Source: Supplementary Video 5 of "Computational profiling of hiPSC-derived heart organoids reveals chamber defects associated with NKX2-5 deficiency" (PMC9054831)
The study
The authors grow three-dimensional heart organoids from human induced pluripotent stem cells (hiPSCs), using a ventricular protocol (no retinoic acid, "RA-") or an atrial protocol (with retinoic acid, "RA+"). They compare normal WTC-line organoids with organoids carrying changes in the cardiac transcription factor gene NKX2-5.

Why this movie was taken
It shows live RA- organoids from Del33, a WTC-derived line in which CRISPR/Cas9 removed the first exon of NKX2-5. The supplement gives differentiation day 15; the main text cites this group of videos for day 30, so the age is not fully certain. Single greyscale transmitted-light view; no fluorescent marker is shown. The methods give one image every 50 ms for organoid recordings, so 500 frames would be about 25 s if that applies here. No clock or scale bar is visible in the frames supplied.

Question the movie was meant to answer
Do organoids lacking the first exon of NKX2-5 show contractile activity, and if so, where and with what rhythm?

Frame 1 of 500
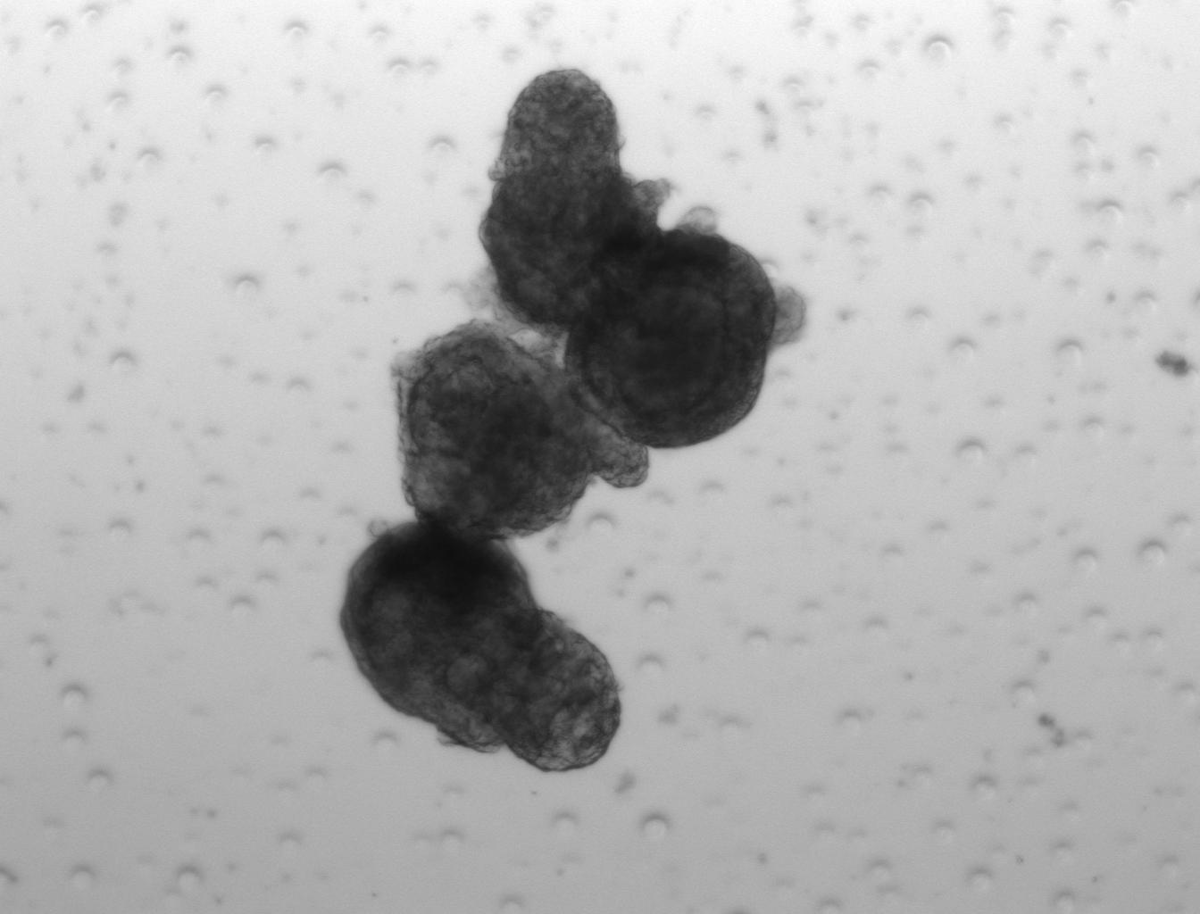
These organoids are balls of tissue grown from human stem cells, and their cardiomyocytes should beat without nerves. In heart muscle generally, pacemaker-like cells depolarise spontaneously, gap junctions pass the action potential on, and calcium entering each cell triggers more release from the sarcoplasmic reticulum, so that sarcomeres shorten together. NKX2-5 helps set up this working-muscle programme: it supports ventricular identity, conduction and coupling genes, and restrains pacemaker genes. Del33 lacks its first exon, so the test is whether the tissue still contracts, where, and whether neighbouring organoids share a rhythm.

At least four organoids touch in a chain, possibly beginning to fuse. Contact alone does not show electrical coupling, which would need gap junctions across the seams. The rounded organoid beside the elongated one is darkest, because thick, dense tissue blocks more light, and a rim runs inside its edge, perhaps an outer cell layer around a denser core or a cavity. Paler lobes and small buds project from several organoids, showing uneven growth; without markers, muscle cannot be told from stromal or epithelial tissue. The margins are mostly intact, so the tissue looks cohesive, but one still frame cannot separate resting from contracted muscle. It serves as the reference shape for later displacement.

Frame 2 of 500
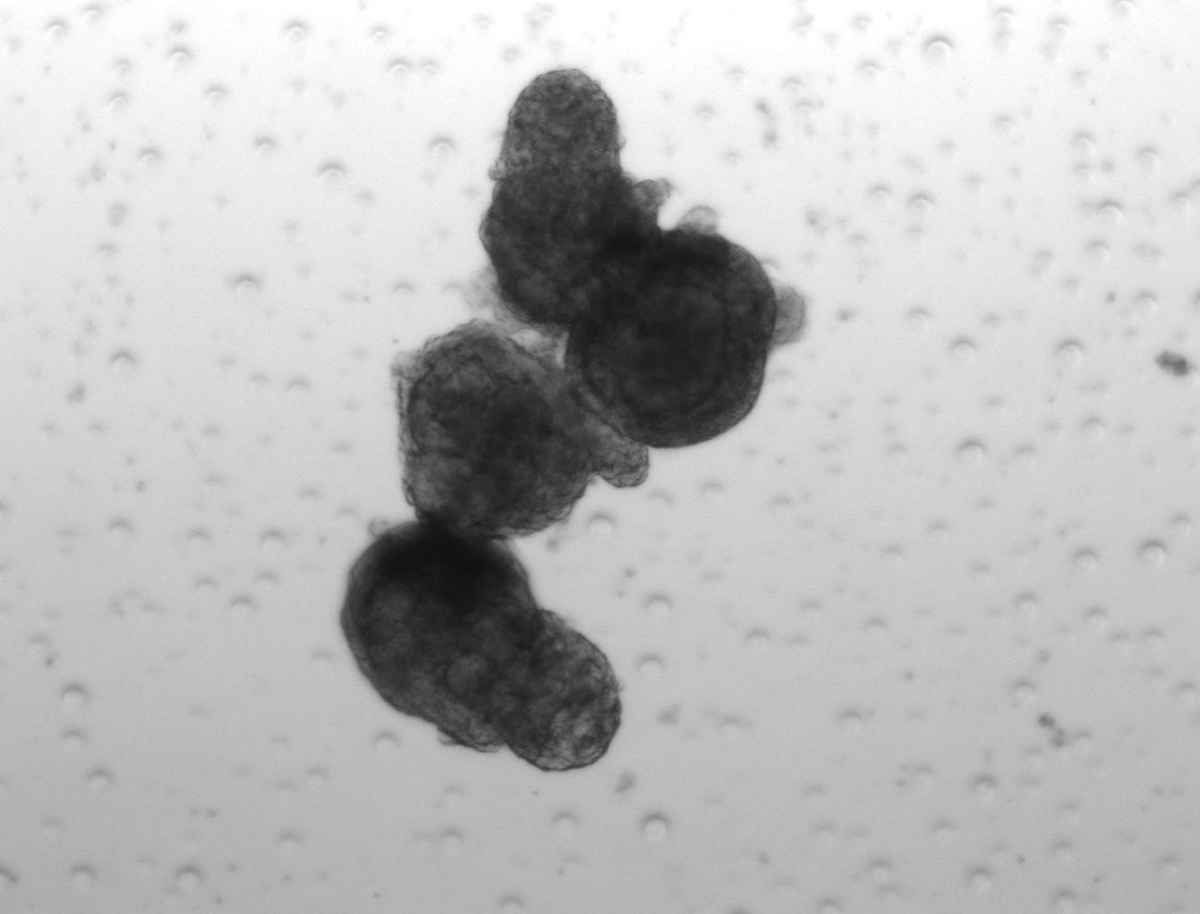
The organoids hold still over this interval: the outer margins, the buds and the contacts between neighbours keep their positions, so no contraction or relaxation is visible. The tissue looks slightly lighter in places, but the background brightens too, so this is a change in illumination rather than thinning muscle.

If the 50 ms interval applies, this stillness says little about whether Del33 tissue can beat. In other hiPSC-derived cardiac tissues, shortening commonly takes one to a few hundred milliseconds to peak, and beats are often separated by a second or more. A single step therefore most likely falls in the rest between beats, when calcium is pumped back into the sarcoplasmic reticulum and pacemaker-like cells drift toward threshold. Tissue that does not contract, or is briefly held near peak shortening, would look the same.

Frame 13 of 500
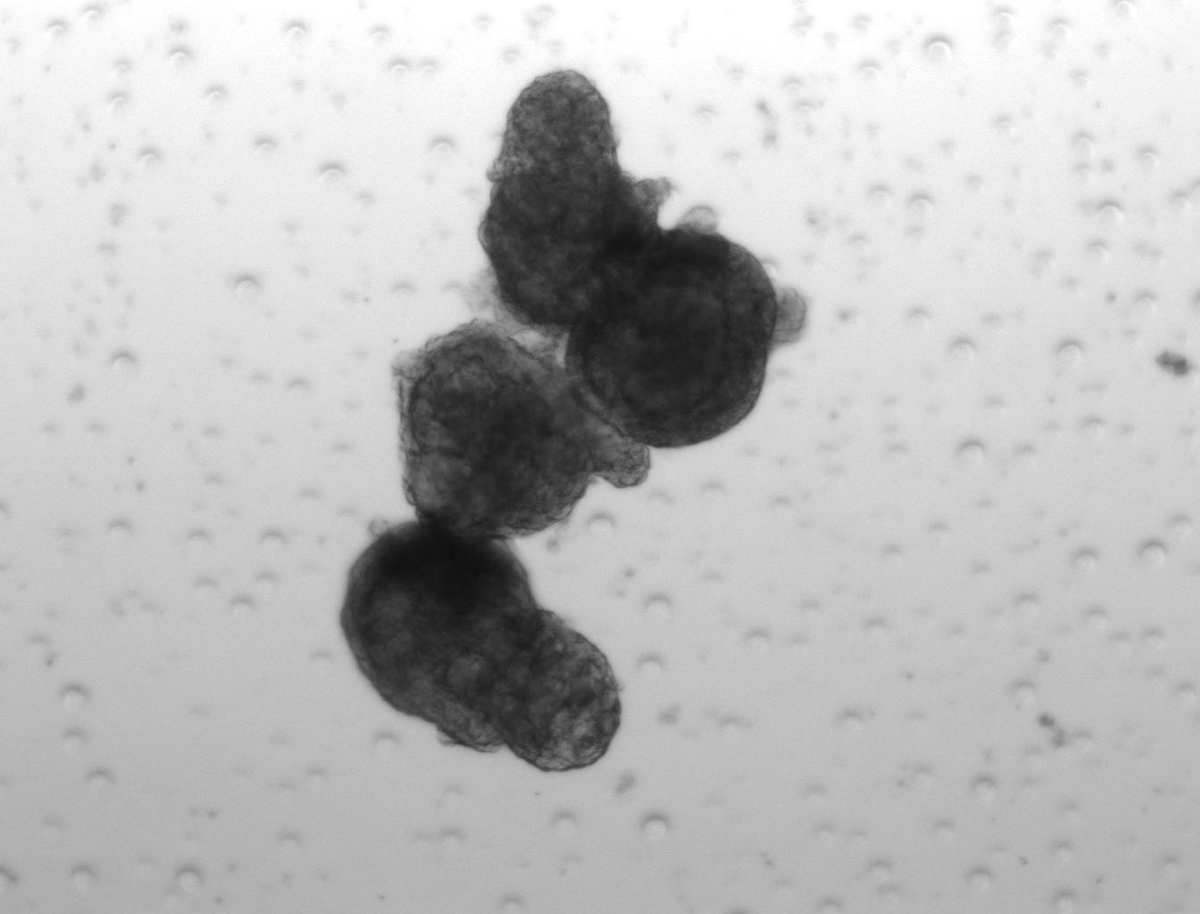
The elongated organoid has begun to contract, so Del33 tissue can shorten. At frame 13 its free lobe is about 5-6% narrower: the flank facing the bud has drawn inward and the tip dips slightly, while the opposite flank barely moves. The narrowing appears within a single step, about 50 ms at the stated interval. That abruptness suits calcium-triggered sarcomere shortening and is too fast for growth or cell migration. The uneven pull probably means that muscle is concentrated on one side, or that the attached base anchors the lobe.

A different movement comes first. At about frame 6 the elongated and rounded organoids rock together by 1-2% of the lobe's width, swinging the lobe away from the bud without narrowing it. The small bud of the middle organoid, wedged against the rounded one, deforms at the same moment, and the far organoid shifts slightly. This suggests a second contractile region near that seam, although its source could lie out of view.

Nkx2-5-null mouse hearts also beat early on, and human NKX2-5-null cultures contract after a delay (PMC5893543), so contraction here is plausible; relaxation and repetition are needed to establish a rhythm.

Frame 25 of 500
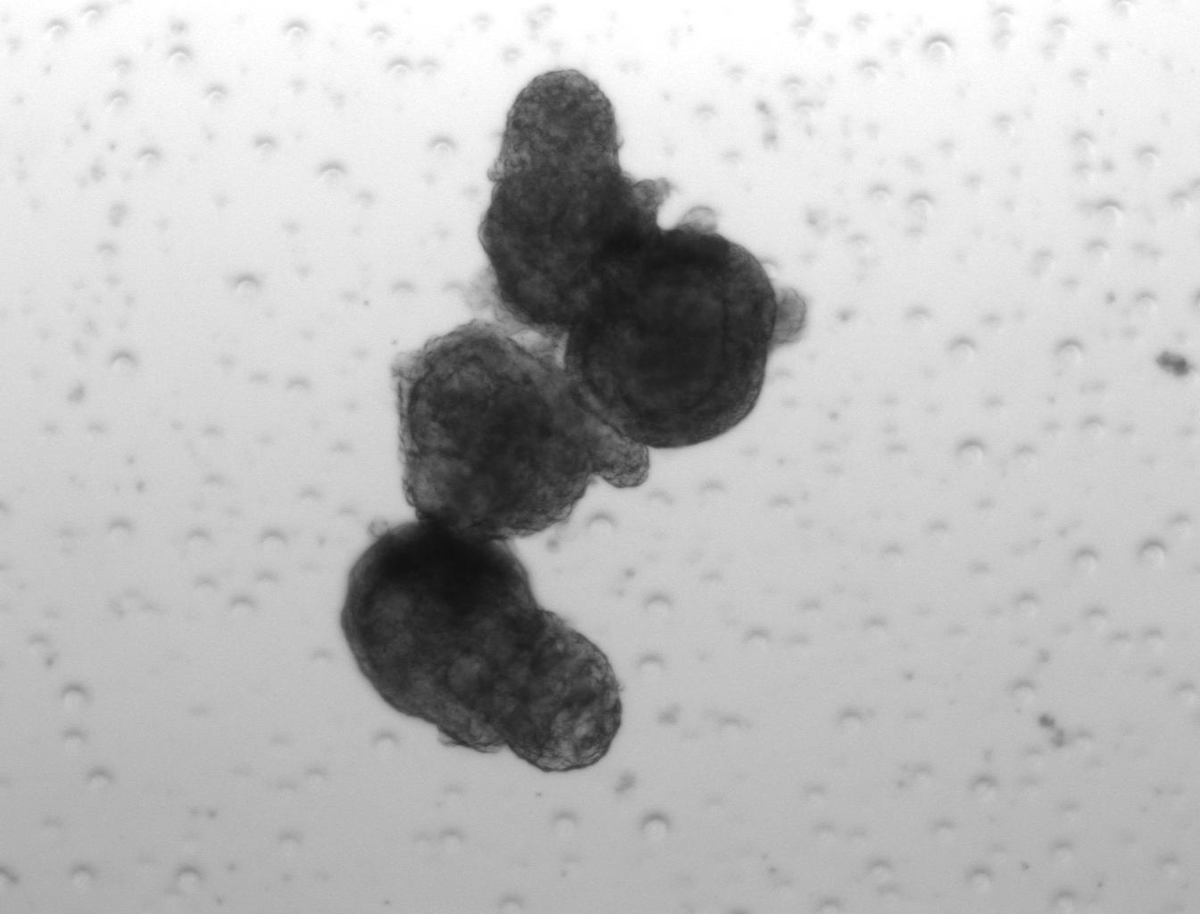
The elongated organoid relaxes, nearly completing one contraction-relaxation cycle. Its free lobe is most drawn in at frames 14-15, about 7% narrower than at rest with the tip lower, then widens until only about 1% of the narrowing remains at frames 23-25. The flank facing the bud swings back outward and the internal texture moves with it. This return to shape supports a muscle beat rather than lasting deformation or drift. At 50 ms per frame, shortening and most of the recovery take about 0.5 s, plausible for immature cardiomyocytes.

Underneath, SERCA pumps are probably returning calcium to the sarcoplasmic reticulum while sodium-calcium exchange exports some. Calcium then leaves troponin, cross-bridges release and the stretched tissue recoils.

The far organoid contracts too. From frame 14 its outer lobe deforms by just under 1%, abruptly, and recovers by about frame 25. It starts within a frame of the elongated lobe, although the two are at opposite ends of the chain; one coincidence cannot show whether they are linked. The rounded organoid is stretched slightly toward the elongated one, probably pulled by it. One beat does not yet give a rhythm.

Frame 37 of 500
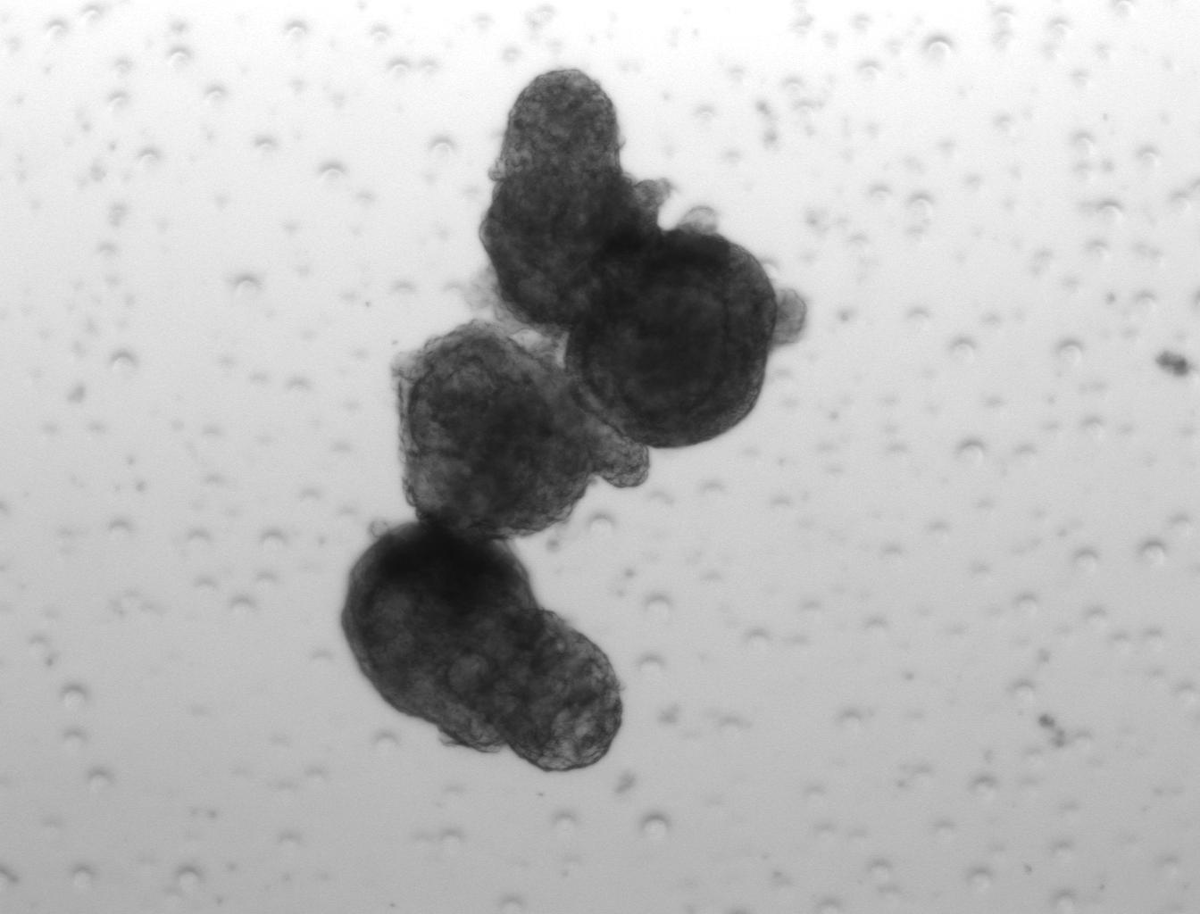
The elongated organoid stays in its relaxing phase, with no second beat. The flank of its free lobe facing the bud eases outward by a percent or two, and the nearby texture and bud base shift slightly the same way while the tip stays almost level. Most of this happens by about frame 30. This is probably the slow tail of relaxation, as the last calcium is cleared and compressed tissue recoils, though passive settling remains possible.

Below threshold, pacemaker-like cells are probably depolarising gradually, which produces no movement. The lobe has now gone about 24 frames since its contraction began, so the next beat must come more than roughly 1.2 s after the first at 50 ms per frame. If the rhythm is regular, that means fewer than about 50 beats per minute. The far organoid's outer lobe has also returned to its resting shape, and no neighbour starts a new contraction, so the regions that moved earlier are all pausing.

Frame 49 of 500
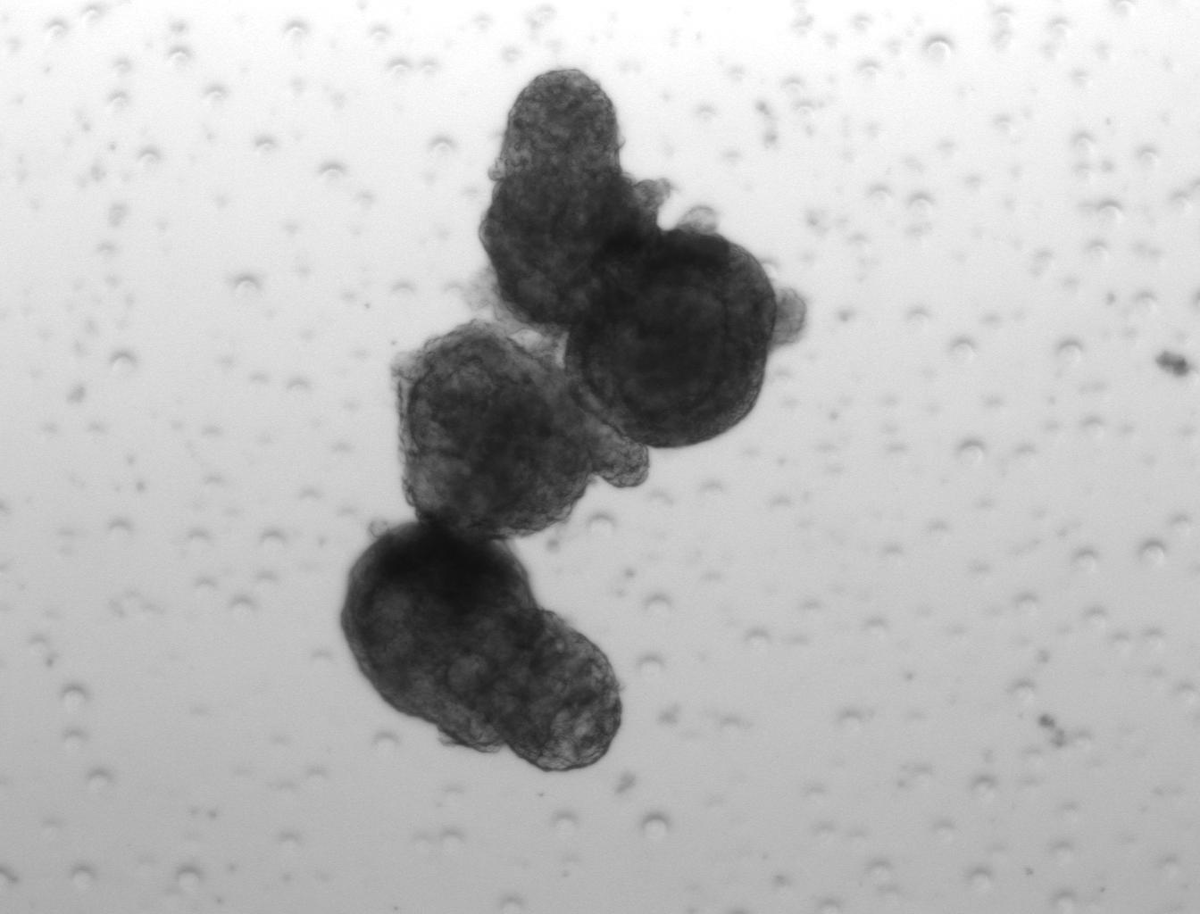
The elongated organoid remains at rest. The flank of its free lobe, its tip and the neighbouring bud all hold position, so the slight outward easing seen earlier has stopped and relaxation now looks complete.

The lobe has now gone about 36 frames, roughly 1.8 s at 50 ms per frame, since its contraction began. If the rhythm is regular, it is slower than about 33 beats per minute. Pacemaker-like cells may be depolarising slowly, or activity may be irregular; transmitted light cannot show membrane voltage, so these cannot be told apart yet.

A different piece of tissue twitches meanwhile. The small pale bud on the outer side of the rounded organoid changes shape abruptly at frame 38, lengthening by about 4% along the organoid's edge, and recovers by about frame 50. The rounded organoid beneath it does not move, so this is not a passive pull from the lobe. The bud probably contains its own muscle and its own trigger. The middle and far organoids stay still, though quiet tissue could still be excitable.

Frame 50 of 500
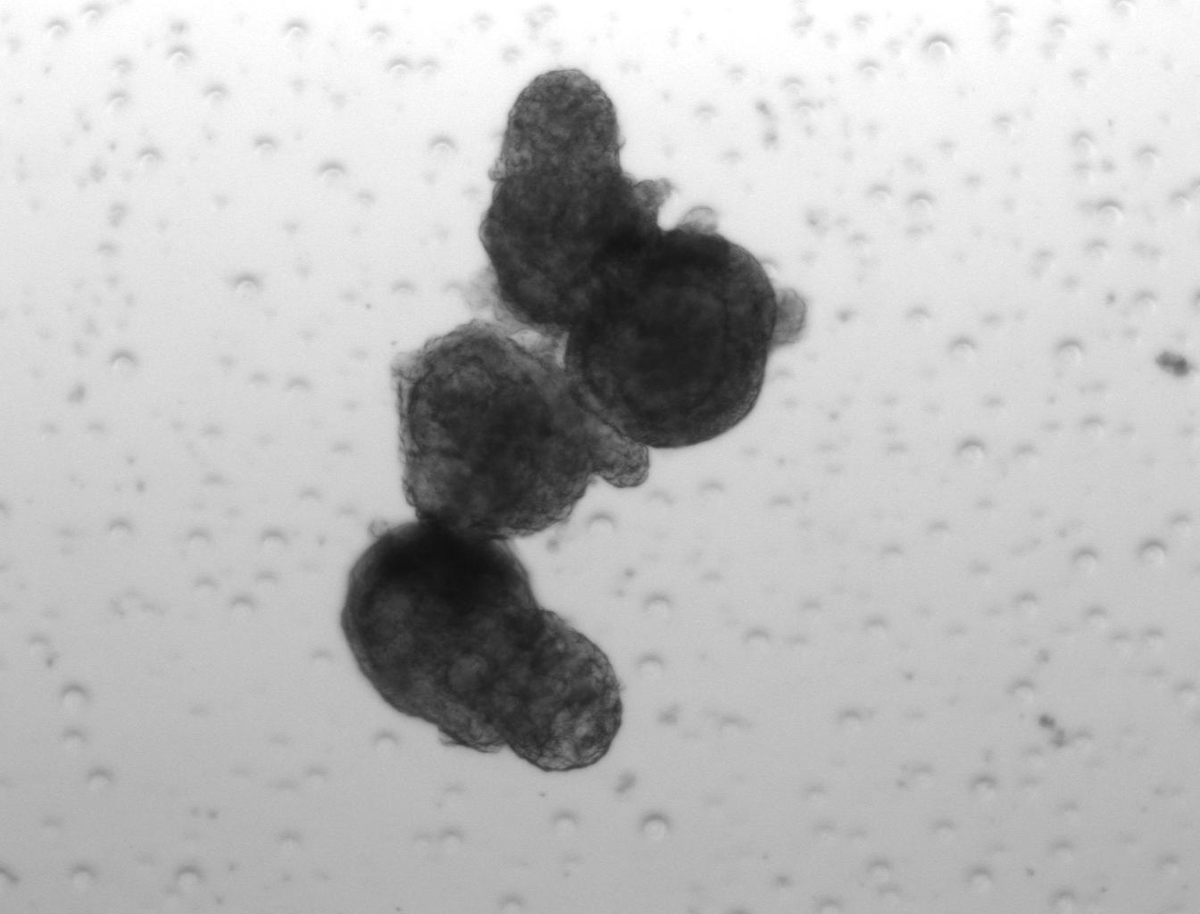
The elongated organoid remains at rest, and no second beat is visible. The flank and tip of its free lobe and the adjoining bud keep their shape and position, and the middle and far organoids likewise hold their outlines and internal texture. The slight overall darkening also affects the background, so it does not indicate thickening muscle.

This single step, about 50 ms if the stated interval applies, adds little to the rhythm estimate: the lobe has now gone about 37 frames, or 1.85 s, since its only contraction began. Its first shortening developed over roughly 100 ms, so a new beat that had just been triggered might not yet move the tissue measurably. Membrane depolarisation and the start of calcium release come before visible shortening, so they could be under way unseen, but nothing here shows that they are.

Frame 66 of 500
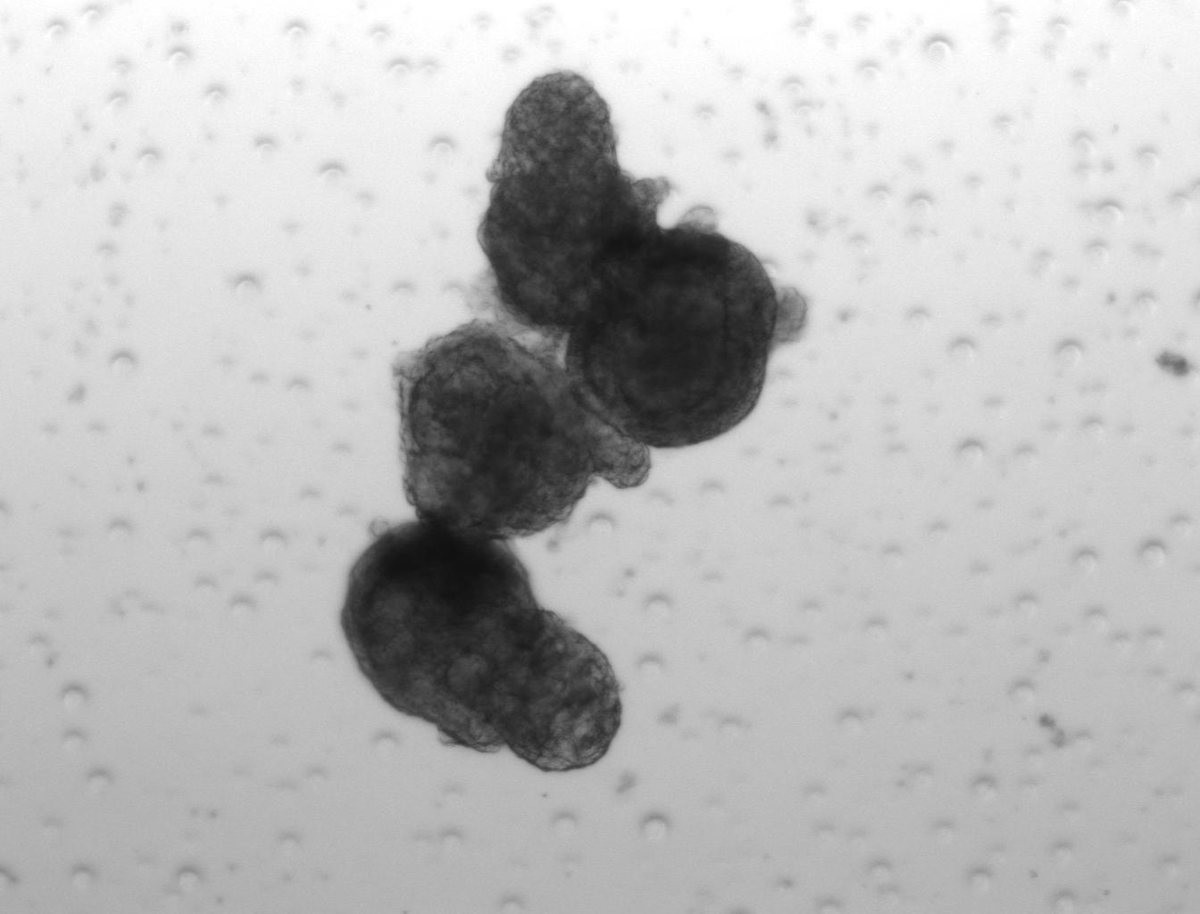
The elongated organoid contracts a second time, so this Del33 lobe beats repeatedly rather than having twitched once. Its shape is unchanged at first, then the free lobe draws in from frame 60, is about 7% narrower by frame 62 and is still narrowed at frame 66. As before, the flank facing the bud and the adjacent texture pull inward and the tip drops slightly, while the opposite flank does not draw in, so the lobe also bends away from the bud. This repeated pattern suggests that the same muscle region is being activated, probably by spontaneous depolarisation triggering calcium release.

Onset to onset, the beats are 47 frames apart: roughly 2.35 s, or about 25 beats per minute if the 50 ms interval applies. One interval cannot show whether the rhythm is regular.

The rounded organoid is stretched by just under 1% toward the lobe, probably pulled passively. At frame 66 the rocking near the middle organoid's small bud starts again, about 60 frames after it was first seen and 6 frames after the lobe's beat. This second region therefore also repeats, on an interval different from the lobe's. The far organoid's outer lobe, which contracted alongside the first beat, does not join this one.

